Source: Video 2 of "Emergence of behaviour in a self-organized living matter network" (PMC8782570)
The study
The authors film the rhythmic contractions of the actomyosin-lined tubes of the slime mould Physarum polycephalum, a giant single cell, break the contraction patterns down into spatial modes, and ask how these relate to cytoplasmic flow, growth and locomotion, with and without a food stimulus.

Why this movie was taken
The organism usually forms a network; here a specimen reduced to a single tube with a locomotion front at either end is used as the simplest version. It lies on 1.5% agar. Raw bright-field images, one panel, no fluorescent marker; pixel intensity along the tube is used as a measure of local tube thickness (contraction state). A food stimulus, a pellet of heat-killed HB101 bacteria, is applied near the left end during the recording. Acquired at one frame every 3 s; the printed clock runs from min -76 to min 88, and zero is probably the time of stimulus application (not stated). Known contraction period is about 100 s. Scale bar 1 mm.

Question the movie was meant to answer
How do the tube and the locomotion fronts at its two ends change over time, before and after food is applied near one end?

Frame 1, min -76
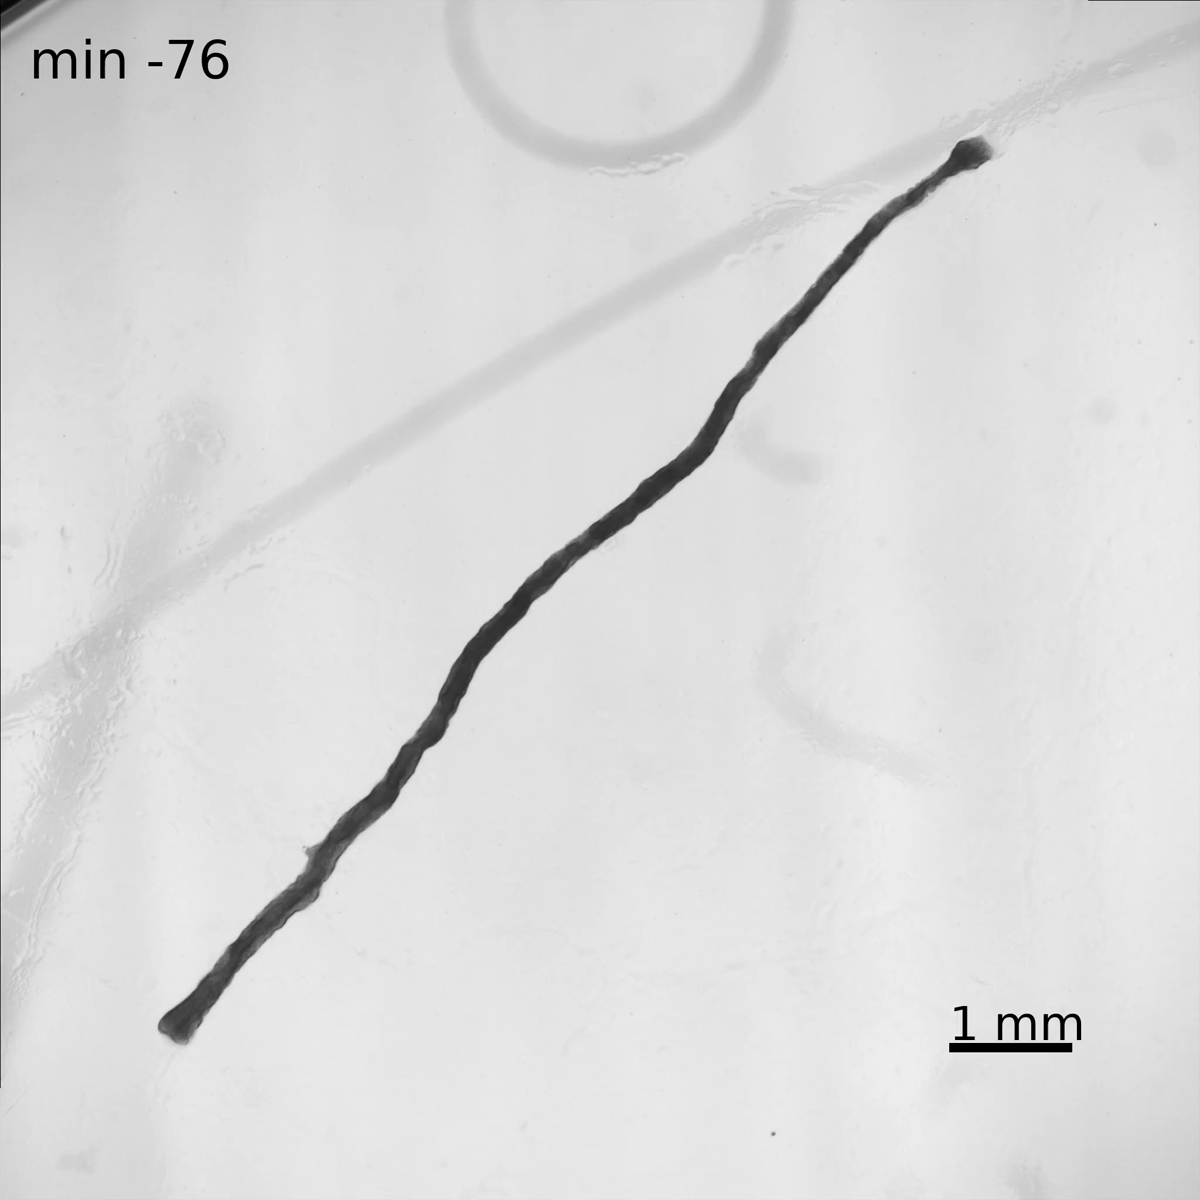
This is one giant Physarum cell, cut down to a single unbranched tube about 10 mm long and roughly 0.2 mm wide. From other work, the tube wall is a gel-like ectoplasm lined with actomyosin, which encloses fluid endoplasm carrying many nuclei. The wall squeezes and relaxes about every 100 s, driving cytoplasm back and forth. When the contractions are coordinated along the tube, they can deliver net volume to one end, where a softer cortex yields and spreads as a locomotion front. With only two ends sharing one cytoplasm, growth at one must largely be paid for by the other or by the tube between. The experiment asks how food near the left end shifts that balance.

At this point, well before the probable stimulus, neither end has spread into a fan. Both are small, blunt, slightly swollen caps, so the cell has not visibly committed to a direction. The cytoplasm absorbs and scatters light, so thicker regions look denser: the middle is dense, while the stretch behind the right cap is narrower. Paler margins and a tiny side bud on the left half probably mark thin peripheral cytoplasm and a minor attempt at outgrowth. One frame cannot reveal the contraction phase or flow direction.

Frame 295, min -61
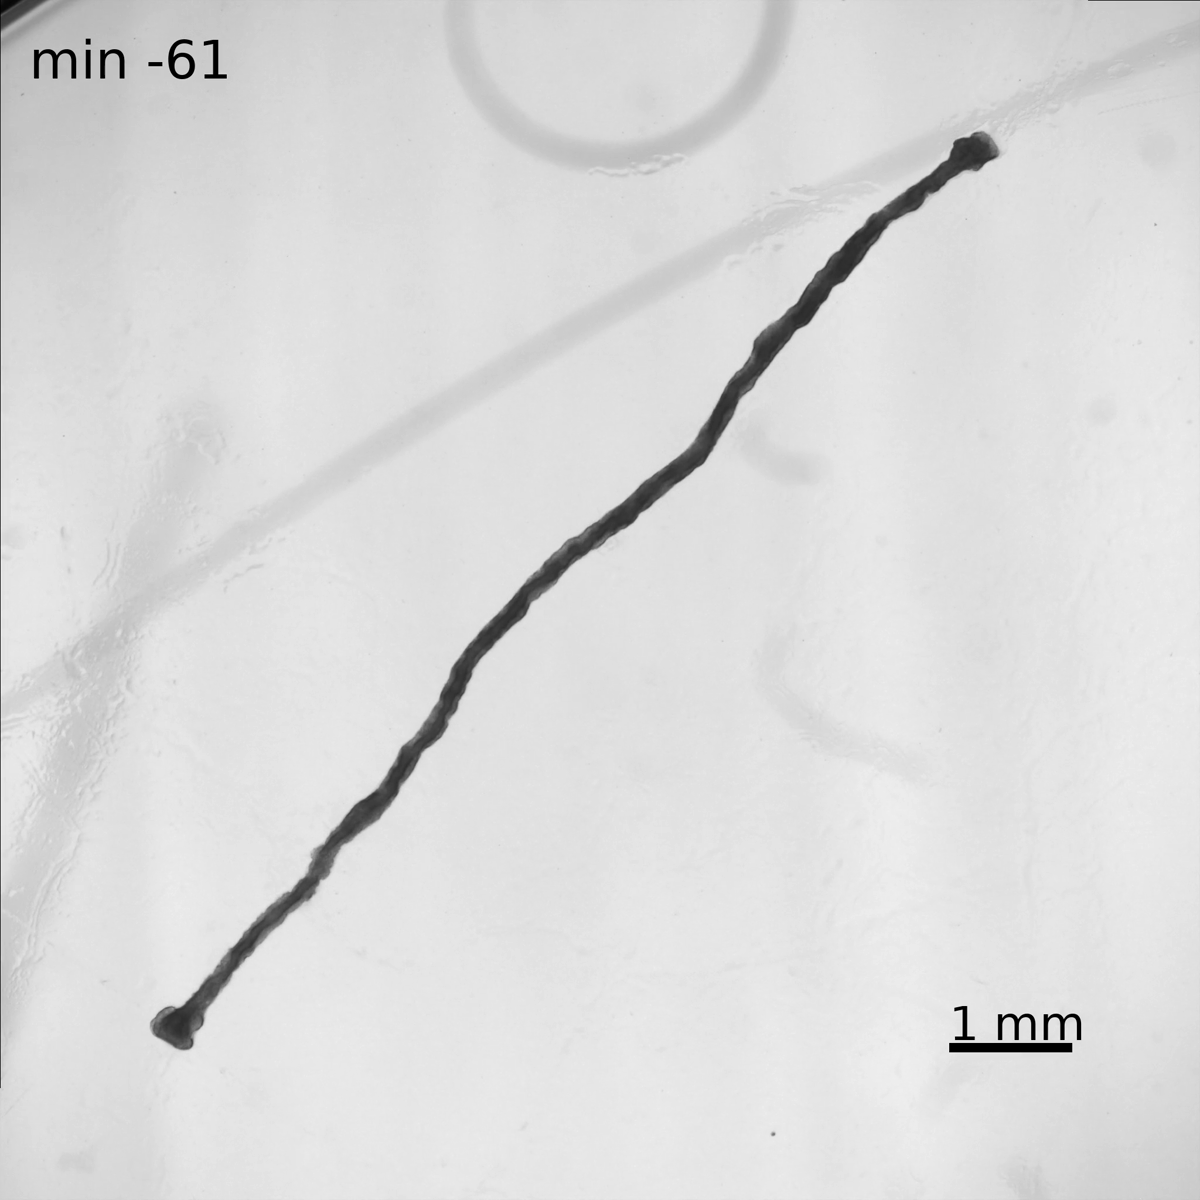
The cell is moving cytoplasm out of its middle and the tube stretch behind the left cap. Part of it goes into the formerly narrow stretch behind the right cap, and part probably into both ends. The middle has slimmed and the right-hand stretch has thickened progressively over 15 minutes, about six cycles of this cell's slow rhythm, which runs at roughly 2.5 minutes here. This points to net transport rather than one passing squeeze.

Both caps have swollen into small, lobed knobs with paler rims, the left one slightly larger. Their cortex is probably soft enough to bulge under the pressure pulses, but neither has spread into a fan and the tube has hardly lengthened. So the ends are growing together, paid for by the tube between them, with no clear winner. The side bud on the left half has largely smoothed away, probably resorbed. The tube's outline is more scalloped, perhaps because its gel wall puckers as the volume inside falls.

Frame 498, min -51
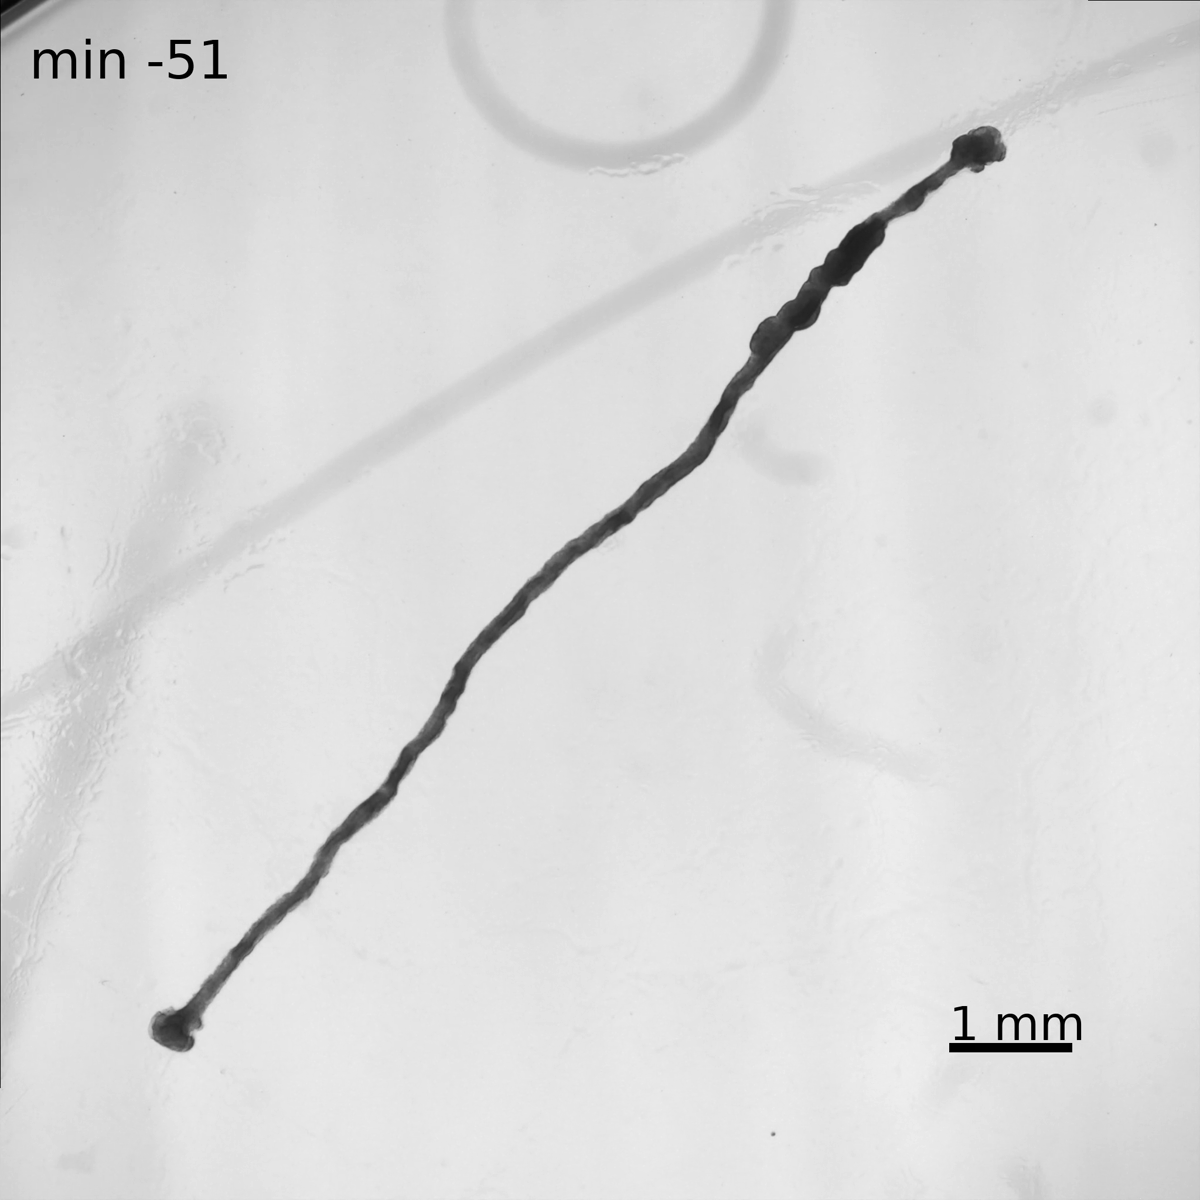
The cell is now pooling cytoplasm in one part of its tube instead of sending most of it to the ends. The stretch a short way behind the right cap has swollen into a chain of dense bulges, while the middle and left half have slimmed and paled, so they are the probable donors. The filling climbs throughout these ten minutes, adding roughly a third to what that stretch holds. Each contraction cycle, about 2.5 minutes long, makes the bulges swell and then give a little back, but each peak is higher than the last. Repeated swelling at the same sites suggests locally softer wall, where actomyosin yields to pressure generated elsewhere.

The tube between the bulges and the right cap has narrowed, perhaps a contracted neck that restricts delivery to the front. The right cap has still grown by over a third in area and become more lobed, whereas the left has hardly advanced. This weakens my earlier picture of both ends growing together. The side bulge nearest the middle could become a branch or be resorbed.

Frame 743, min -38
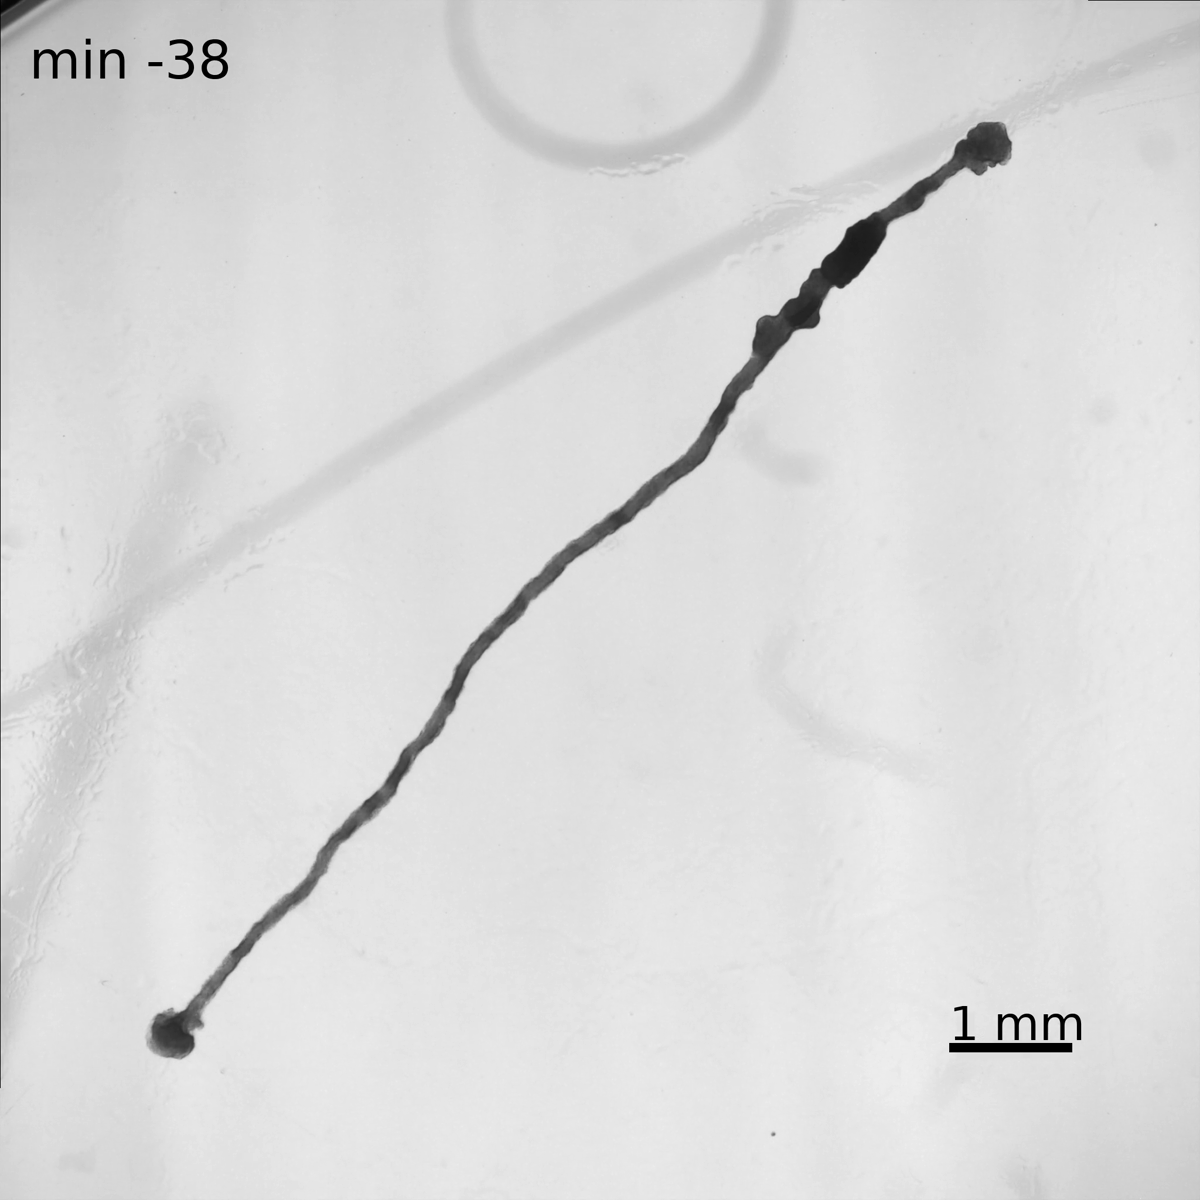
The cell is still moving net cytoplasm into its store behind the right cap while its left half drains, with a strong contraction rhythm on top. Every 2.3 to 2.4 minutes the left half widens and narrows by nearly 30 percent along its whole length. The dense bulges do the opposite almost exactly, shrinking as the left half fills and swelling as it is squeezed. Opposite phases at this period fit endoplasm being pushed from one region into the other and back.

Under this shuttling the balance shifts: averaged over cycles, the left half loses about a quarter of its content. The store is fullest around min -42 and then levels off. The bulges persist at the same sites and are now more sharply separated by constrictions, which supports locally yielding wall. The bud nearest the middle protrudes more but has not become a branch. Both caps have gained a quarter to a third in area, the right one more, so a little of each stroke is also being left at the ends.

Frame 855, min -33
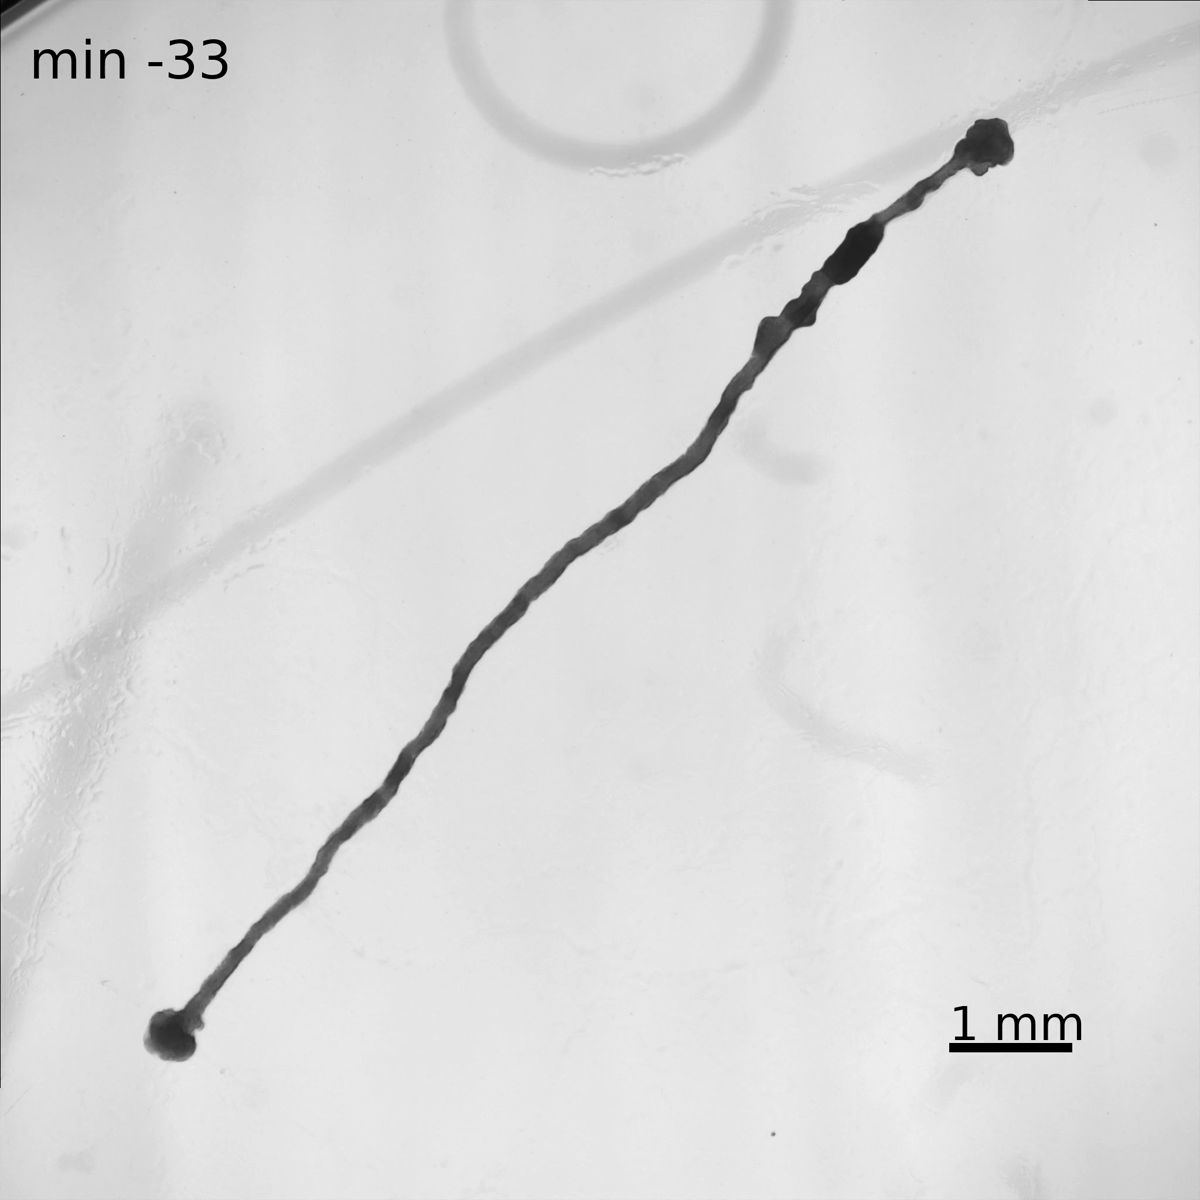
The cell is shuttling endoplasm hard, and a share of each stroke now stays in both ends. Its left half widens and darkens over its whole length within about a minute, narrows again, then repeats every 2.3 to 2.5 minutes. Because the left half moves almost as one, its wall is probably contracting nearly in phase. The dense bulges behind the right cap swing the opposite way, again fitting exchange between the two regions.

The two caps fill together as the left half is squeezed. In only five minutes each gains about 15 percent in area and becomes clearly denser, their fastest joint growth so far. Averaged over cycles, the payment comes mainly from the store behind the right cap, which has begun to empty, and slightly from the still thinning left half.

The bulges stay at the same sites, so that store outlasts many cycles, and the bud nearest the middle has not extended into a branch. Neither end yet dominates.

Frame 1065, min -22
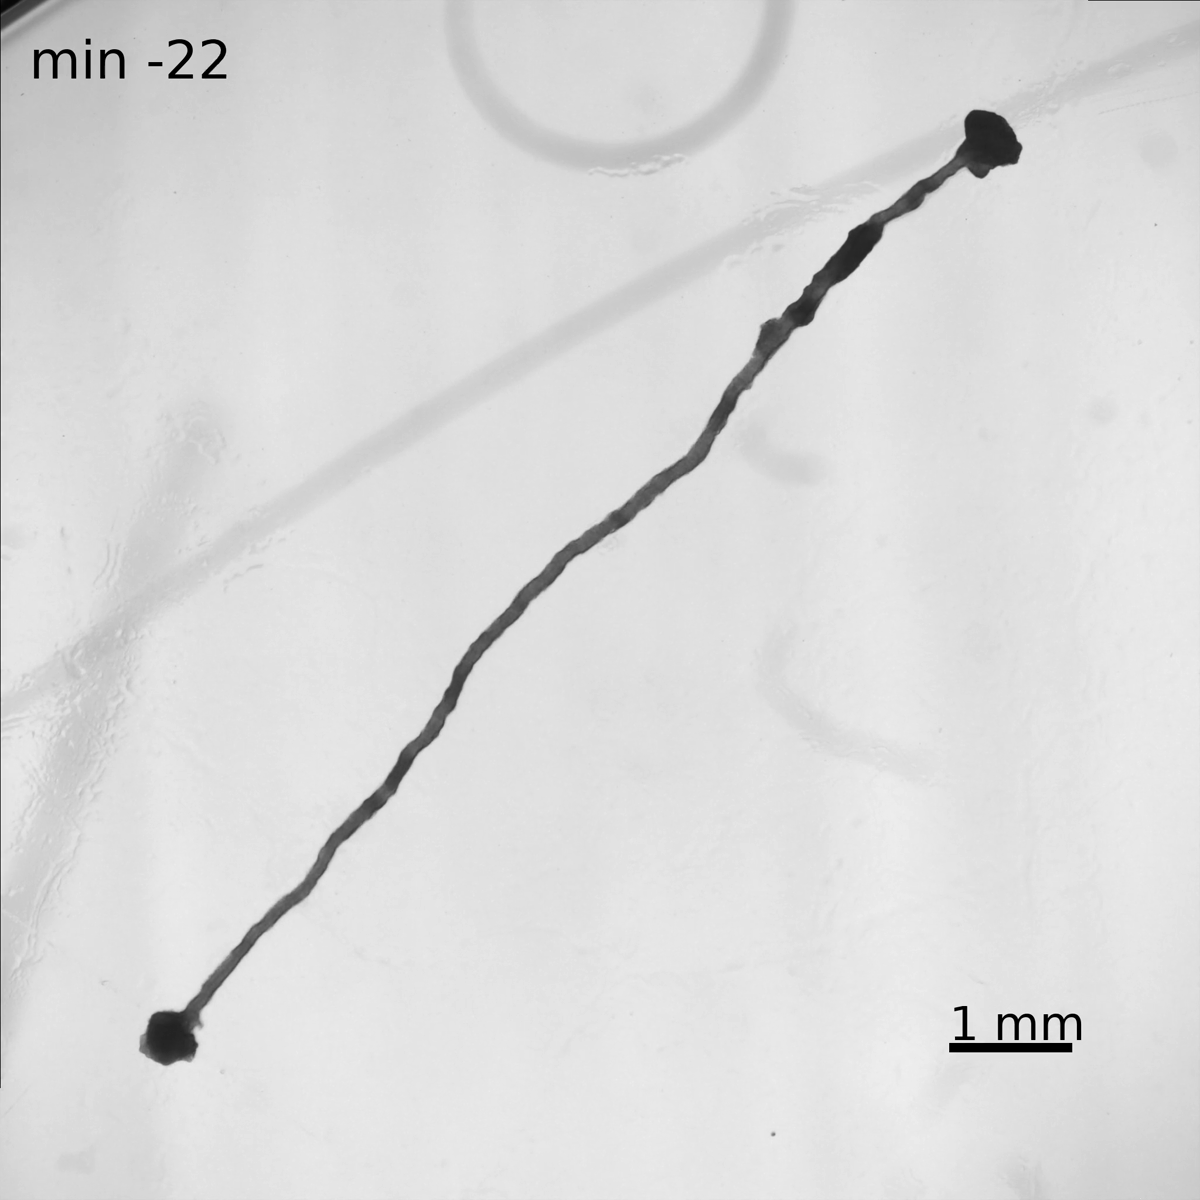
The cell is now banking cytoplasm in both ends, and the tube between them is paying for it. Both caps have become denser and slightly larger, the right one more so, and its outer edge has pushed forward a little. This gain builds up over several samples, so it is probably net filling, though contraction phase may exaggerate the final contrast. Because the caps thicken more than they spread, their cortex probably still holds the incoming endoplasm as a mound.

The shuttling continues beneath this trend: when the left half is thinnest and palest, the bulges behind the right cap look fullest. By the end both the tube and the bulges are slimmer, and the bud nearest the middle has shrunk, so it is probably being resorbed. The narrow neck behind the right cap has not stopped that cap filling, which weakens my idea that it restricts delivery. The right end leads slightly, but neither has formed a fan.

